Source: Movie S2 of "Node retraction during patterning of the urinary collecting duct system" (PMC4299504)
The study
The authors grow embryonic mouse kidneys in culture and film the collecting duct system, a branched tree of epithelial tubes that forms from the ureteric bud, to learn how the shape of the tree develops after early branching.

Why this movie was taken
It is a high-magnification view of part of one kidney, also filmed at lower magnification. The kidney was isolated at E11.5 from an Lgr5-EGFP-ires-CreERT2 knock-in mouse embryo and grown in low-volume (Sebinger) culture. The field shows part of the collecting duct tree with branch points (nodes). Single greyscale panel, no labels or clock; the imaging channel is not stated, and no marker is described for this view. Frames were captured every 15 min; the matching figure compares 9.4 days of culture with 1.2 days later, which fits 114 frames, but the movie's exact start and end are not stated. The figure images are 161 µm across; the movie field is probably the same.

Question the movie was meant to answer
Does the arrangement of the collecting duct branches and their branch points change over this period, and if so, how?

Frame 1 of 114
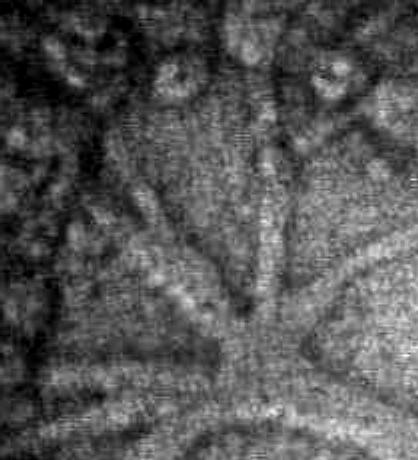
The collecting duct system is a branched tree of epithelial tubes that grows from the ureteric bud. In the embryonic kidney, signals from the surrounding mesenchyme, notably GDNF acting through Ret, drive proliferation and repeated splitting at the tips, while those tips induce nearby mesenchyme to form nephrons. Each split leaves a node where daughter ducts meet their parent. Branching alone would fix the tree's layout, but stalk cells could still alter it by growing, rearranging or shifting between tubes, moving a node or changing how many ducts meet there. The movie tests whether established nodes stay put.

After about nine days in culture (probably, from the matching figure), this part of the tree is already branched. Several ducts converge on a shared junction: one slants in from the left, one runs nearly straight toward it, a third arches in from the right, and broader epithelium continues below, probably including the parent duct that leads to the ureter. The near-vertical duct seems to fork far from the junction: a dark wedge there separates it from a fainter strip that angles toward the rounded structures. Darker wedges between the ducts, probably stroma or interstitial space, mark the crotches whose positions will reveal any node movement. Rounded, ring-like structures beyond the ducts may be tubules or developing nephrons in cross-section, but without a stated marker their identity is uncertain. One frame cannot show whether the junctions are stable.

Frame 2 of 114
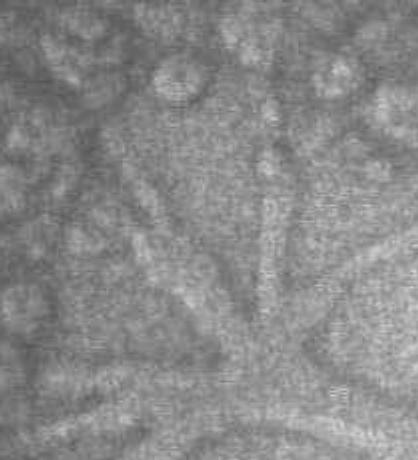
The duct junction keeps its layout over these 15 minutes: the same three ducts converge on it, and the wedges of probable stroma between them keep their places. The ring-like structures nearby also stay put, so neither the ducts nor their surroundings have measurably shifted. The whole field loses contrast at once, which points to illumination or focus rather than to stroma filling in or ducts fading.

Stability at this timescale is expected. Collecting duct cells are joined by E-cadherin-based junctions and sit on a laminin-rich basement membrane, so moving a node would require many cells to exchange neighbours or change shape while the matrix in the crotch is remodelled. In other epithelia, that kind of tissue-scale change usually builds up over hours. This interval therefore serves as a baseline and does not yet show whether the node is fixed.

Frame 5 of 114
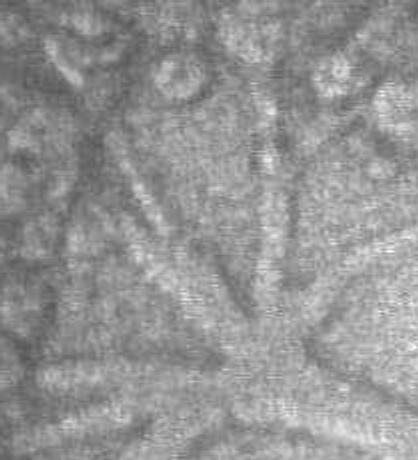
The junction holds its arrangement over these 45 minutes. The crotch between the left and near-vertical ducts, and the crotches on either side of the junction, stay where they were, so no duct has visibly shifted its attachment or merged with a neighbour. Contrast recovers across the field, which supports the earlier reading that its loss came from imaging.

The clearer view refines the anatomy. The left duct appears to have two limbs that meet before it reaches the junction, so it may carry a node of its own, although two walls of one tube with a lumen between them could look similar. Further ducts approach the junction from below on both sides, so my earlier account of three ducts plus a possible parent was probably too simple.

Any cell rearrangement within these walls is either balanced or too slow to displace a crotch yet. The short segments between neighbouring nodes are now the most useful distances to follow.

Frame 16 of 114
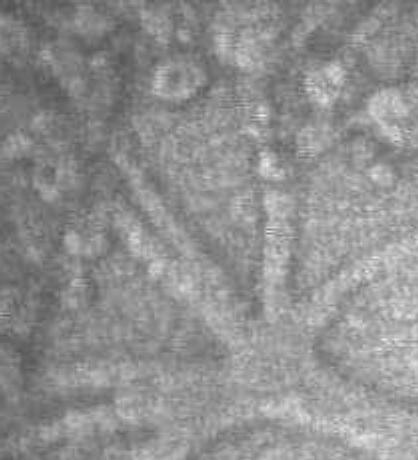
The collecting duct tree still holds its branching pattern after almost three hours. The left, near-vertical and right-hand ducts remain attached to the same junction, and none has merged with or moved onto another. The crotch between the left and near-vertical ducts barely moves. The right-hand crotch and the lower part of the near-vertical duct lie a few micrometres farther right, a distance smaller than a typical epithelial cell and too little to show that the node itself is migrating. Slight bending of the ducts or settling of the tissue could explain it.

The two limbs of the left duct now run as nearly parallel strips beside a narrow dark slit, but the slit's end nearest the junction has not clearly advanced or retreated. Zipping together of two daughter ducts would be expected to move that end outward, so there is no evidence of it yet. A lumen between two walls also remains possible. Nearby ring-like structures shift and change outline slightly, which could reflect tissue growth or small focus changes.

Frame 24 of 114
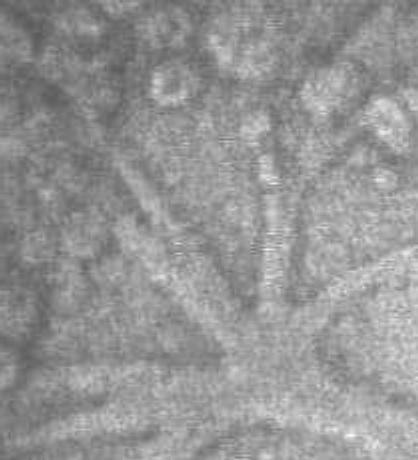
The main junction keeps its attachments over two more hours, while the fork at the outer end of the near-vertical duct comes into view and may be starting to shift. A dark, probably stromal wedge now separates the bright patch on the left limb from a fainter right limb. Its tip lies roughly 4–5 µm nearer the node, a little more than the 1–3 µm by which the bright patch and the ring-like structures move the same way. The right limb is still faint, so clearer focus could account for the rest. If the step is real, epithelium at the fork would be rearranging as stroma follows.

The crotch between the near-vertical and right-hand ducts deepens by 1–2 µm, but the right-hand duct swings the same way, so bending or growth of that duct explains it better than stroma cutting into the node. The slit between the two limbs of the left duct has not clearly closed or opened at the end nearest the junction.

The rounded structures away from the ducts change more, and one beside the left duct fades. They may be growing or folding nephrons, or simply moving through the focal plane.

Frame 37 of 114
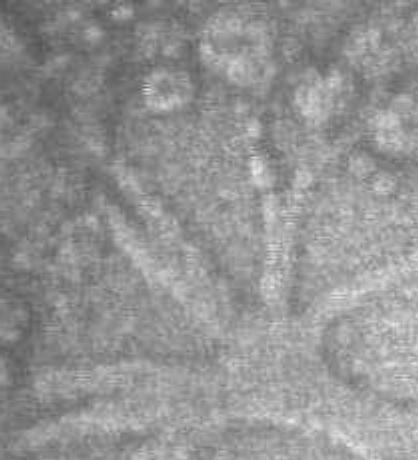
The fork on the near-vertical duct is retreating toward the main node. Its two limbs flank a dark, probably stromal wedge and join into a short stem, and the wedge's tip lies about 9–10 µm deeper than three and a quarter hours ago. The bright patch on the left limb and the ring-like structures above move the same way by only 1.5–3 µm, so tissue drift does not account for it. The stem shortens from roughly 55 µm to about 46 µm.

Focus remains a concern because the right limb was faint at first. However, the outer edge of that limb also bends into the stem lower down, and the stem just below the fork is slightly wider. A wedge that merely came into focus would not be expected to move the duct's outer flank. Probably stem cells are exchanging neighbours and joining the limbs or the node while stroma fills the crotch. Live imaging of the younger ureteric bud shows that trunk cells do exchange places through rosettes (PMC12710801), but no cell can be followed here.

Every duct keeps its attachment to the main node. The left duct's slit is clearer at its outer end, and its inner end shows no sign of zipping.

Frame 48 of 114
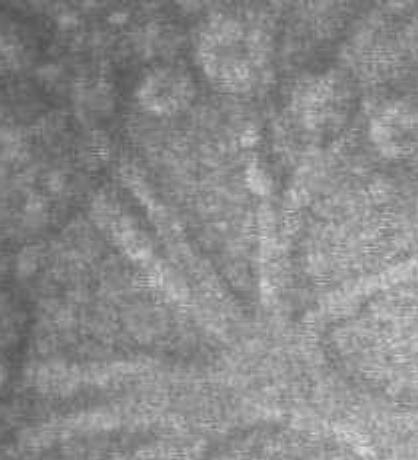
The fork's retreat has slowed. Over nearly three hours its wedge advances only about 3 µm, and the stem, now roughly 44 µm, is barely shorter than before, within the error of the measurement. Every duct keeps its attachment to the main node. Bright cells or debris beside the fork lie about 1.5–2 µm closer to the node, but the nearby ring-like structures move as far or slightly farther, so this small step is tissue drift or tilt.

The gain of the previous hours is not lost, however. The wedge stays at its deeper level and the stem goes on widening below the fork by a micrometre or two, as expected if the limbs are about to separate there. Cell rearrangement in the stem may therefore be continuing without yet moving the crotch.

The left duct's slit again shows no sign of zipping. Small rounded structures beyond the right side of the fork disappear and others change outline, probably developing nephrons moving or leaving focus.

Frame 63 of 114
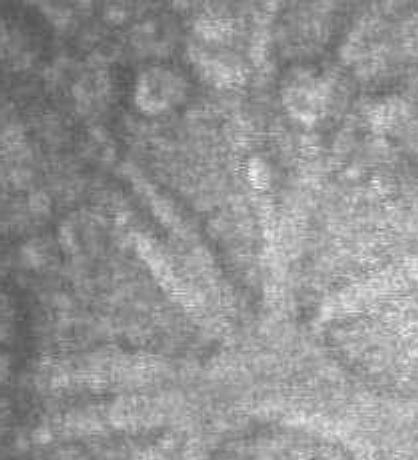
The fork pauses while its stem broadens. Over nearly four hours the wedge tip shows no net advance, and the stem stays about 44 µm long. The bright patch moves back about 1.5 µm with the nearest ring-like structure, which is drift rather than the fork reversing.

The stem's right flank, in contrast, lies roughly 3–4 µm farther from its axis in the region below the fork, and the right limb is now a clear band leading toward a rounded structure, perhaps a tip or a nephron connection. The change builds over many views, so it is hard to explain as a brief loss of focus. Stem cells may be spreading sideways before the limbs separate: widening the stem this way would let the crotch later cut deeper without any duct losing cells. Growth of the right limb could also contribute.

At about fifteen and a half hours every duct keeps its attachment, and the left duct's slit shows no zipping. Rounded structures beyond the fork change outline more than the ducts do, perhaps through growth or folding of nephrons, though focus could contribute.

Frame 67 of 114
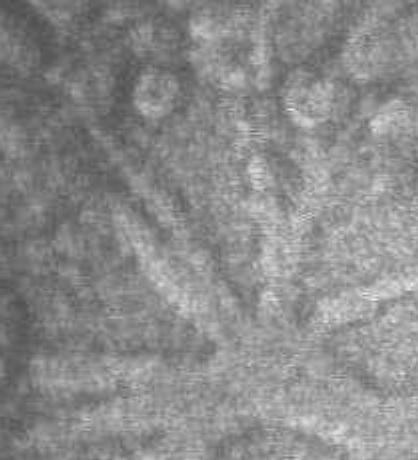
The collecting duct tree holds its attachments through this hour, and the fork of the near-vertical duct may be starting to move again. Its wedge is sharper and ends perhaps 2–5 µm nearer the main node, while the bright patch hardly moves and the crotches at the stem's base stay within about 2–3 µm of their earlier places. That is close to the limit of what this view can resolve.

The right limb stays in the same place and is traceable over most of its length, which supports a persistent branch. The stem looks first like one broad band, then briefly like two walls with a darker core, possibly a lumen or the first parting of the two limbs. This appearance reverses within 15–30 minutes, too fast to be convincing as epithelial rearrangement on its own.

The left duct's limbs can be followed farther outward, but the inner end of their slit stays put, so there is still no evidence of zipping.

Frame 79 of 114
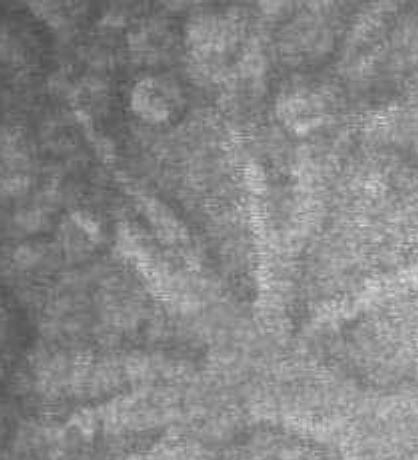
The fork on the near-vertical duct moves another step toward the main node. The probable stromal wedge between its limbs reaches about 5–6 µm deeper than three hours ago, and the limbs stay separate in several successive views, forming a clear V. The bright patch and the ring-like structures move only 1–2 µm the same way, so drift does not explain it. The crotches at the stem's base move little, leaving a stem of roughly 36 µm against about 46 µm at nine hours.

The new crotch now lies within the stretch of stem that had broadened in the preceding hours. Stem epithelium is therefore probably parting into the two limbs, or being taken up by the node through cell rearrangement, while stroma fills the crotch. The gap between the limbs at a fixed distance from the crotch is still 18–20 µm, so the whole fork is moving down the stem with its shape kept, rather than being pulled wide open. The tip of the wedge is faint, and focus still adds a few micrometres of doubt.

The left duct's slit shows no zipping. A rounded structure beside that duct gains a curved rim, perhaps a developing nephron coming into focus.

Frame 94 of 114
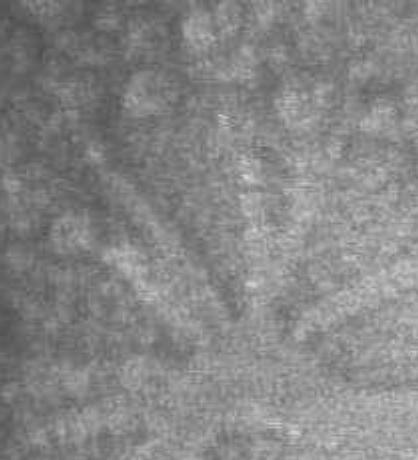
The fork on the near-vertical duct keeps its position close to the main node, which strengthens the case for real remodelling. Over these three and three-quarter hours the limbs form a clear V and the wedge does not return to its former height when contrast falls. Its tip advances by no more than 1–2 µm, so the stem, still about 35 µm long, is shortening in steps separated by pauses.

The crotch between this stem and the left duct ends 1–2 µm deeper, while the ring-like structures above drift slightly the opposite way. The left duct itself shifts in step with its crotch, so the duct is probably swinging sideways as the surrounding tissue grows, rather than stroma cutting into the node. The lower crotches on the two sides of the node are also farther apart than at the start, roughly 42 µm against 33 µm, as expected if some stem cells have joined the node's walls. Growth or flattening of the node could do the same, and no single cell can be followed here.

The left duct's slit fades and returns without closing steadily, so there is no zipping. All ducts keep their attachments.

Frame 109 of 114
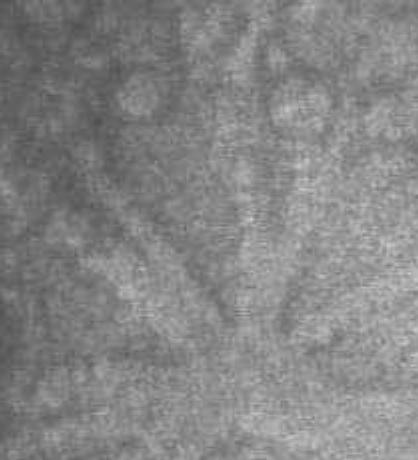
The fork keeps its gain while the node and its ducts shift slightly as a block. The wedge tip on the near-vertical duct lies 2–3 µm farther along, but the crotches on both sides of the stem's base deepen by about 2–3 µm too, and the lower wall and lower crotches of the node move the same way. The stem therefore remains about 35 µm long, with no new shortening. The ring-like structures above hardly move, so the node is drifting or settling relative to them. Growth of the tissue between them, or slight tilt, would do this. The matched movement argues against stroma cutting into the node on one side only.

Both limbs of the fork stay visible and the V persists as contrast falls, which supports two real ducts with a lasting crotch between them.

The left duct's two limbs blur together near the node in some views, yet their slit persists and opens outward into darker, probably stromal tissue, where the lower limb bends toward a rounded structure. That favours two ducts over one tube with a lumen, and gives no sign of zipping. Every duct remains attached.

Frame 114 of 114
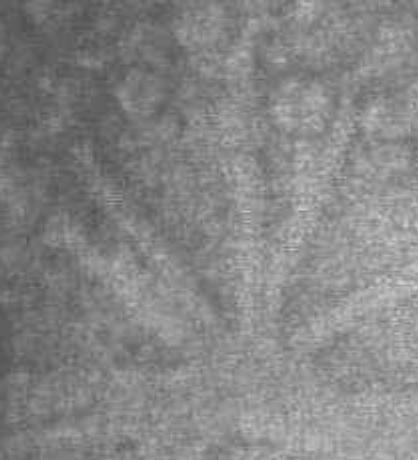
The collecting duct tree ends the movie with its fork held close to the main node. Over these 75 minutes neither the wedge tip nor the stem changes beyond the measurement error, so this is a plateau rather than a fresh step. The stem is about 35–38 µm long, against about 46 µm at nine hours and perhaps 55–58 µm in the first hours, when the right limb was faint. The retreat therefore came in steps, one between about six and nine hours and one between about sixteen and nineteen and a half, each followed by a pause.

Stem cells probably exchange neighbours and join the node's walls and the limbs as stroma fills the crotch, since the limbs keep their spacing near the crotch and the node has become broader. Differential growth of the limbs or tilt of the fork could contribute, and no cell boundaries are visible to decide.

The left duct's slit remains open. Over about 28 hours every duct stayed attached. Continued shortening would bring several ducts onto one node, an arrangement like that of the mature kidney, where collecting ducts converge toward the papilla.

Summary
The collecting duct tree forms as the ureteric bud splits repeatedly at its tips, each split leaving a node. Its layout can then change only if epithelial cells around the nodes grow or rearrange while stroma and matrix adjust. At the start, probably about nine days into culture, several ducts already shared a main node, and the near-vertical one already forked farther out, its right limb faint. Every duct stayed attached for the roughly 28 hours filmed. The fork retreated toward the main node in steps. If the field is 161 µm wide, the stem joining them measured perhaps 55–58 µm at 3–6 h, about 46 µm at 9 h, about 44 µm from 12 to 15.5 h, about 36 µm by 19.5 h and 35–38 µm at the end. The stem broadened below the fork before the second step. Stem epithelium was therefore probably parting into the limbs and being taken up by the node, with stroma filling the crotch. The left duct's two limbs showed no zipping.

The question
Yes: the branching pattern persists, with no duct lost or moved to another parent, but one established fork retreats toward the main node and its stem shortens by about 20 µm, or about 10 µm counting only from 9 h, when both limbs are clear. Frames 16, 37, 63, 79 and 114 show the course. The wedge tip moves about 30 µm in the field, while the ring-like structures move only 5–12 µm toward the node and the bright patch on the left limb about 3 µm, so drift explains only part. Focus is an unlikely sole cause, because the outer flank of the right limb joins the stem lower as the wedge deepens. The right-hand crotch deepens by about 13 µm, but mostly as the right-hand duct swings, so it is poor evidence for remodelling. In the wide-field movie of this kidney, the authors ring this fork among several they regard as retracting. The two nodes do not finish merging here.

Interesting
1. The main node broadens as the stem shortens. The lower crotches on its two sides separate from about 33 µm to 45 µm. Stem cells might be joining the node's walls; the authors' wide-field annotation likewise marks ducts downstream of retracting nodes as growing in girth. Confidence is moderate for the widening, low for the cause. Sparse membrane labelling with confocal tracking would show where the cells go.

2. The fork keeps its shape as it retreats. At a fixed distance from the crotch the limbs stay about 18–20 µm apart, and the wider gap at any one level follows from the crotch having passed it. This fits a crotch that travels along the stem better than limbs pulled apart as a whole. Confidence is moderate. Laser cuts to one limb, or local inhibition of myosin or stromal proliferation, would test what drives it.

3. The left duct's slit does not retreat as far as the neighbouring fork; its inner end may deepen by 6–8 µm, within focus uncertainty. Its outer end opens between limbs that diverge, so it is probably a cleft between two ducts rather than a lumen, which would make it a node under different local control. Confidence is low. E-cadherin, laminin and apical-marker staining would identify it, and filming many nodes would test for local control.

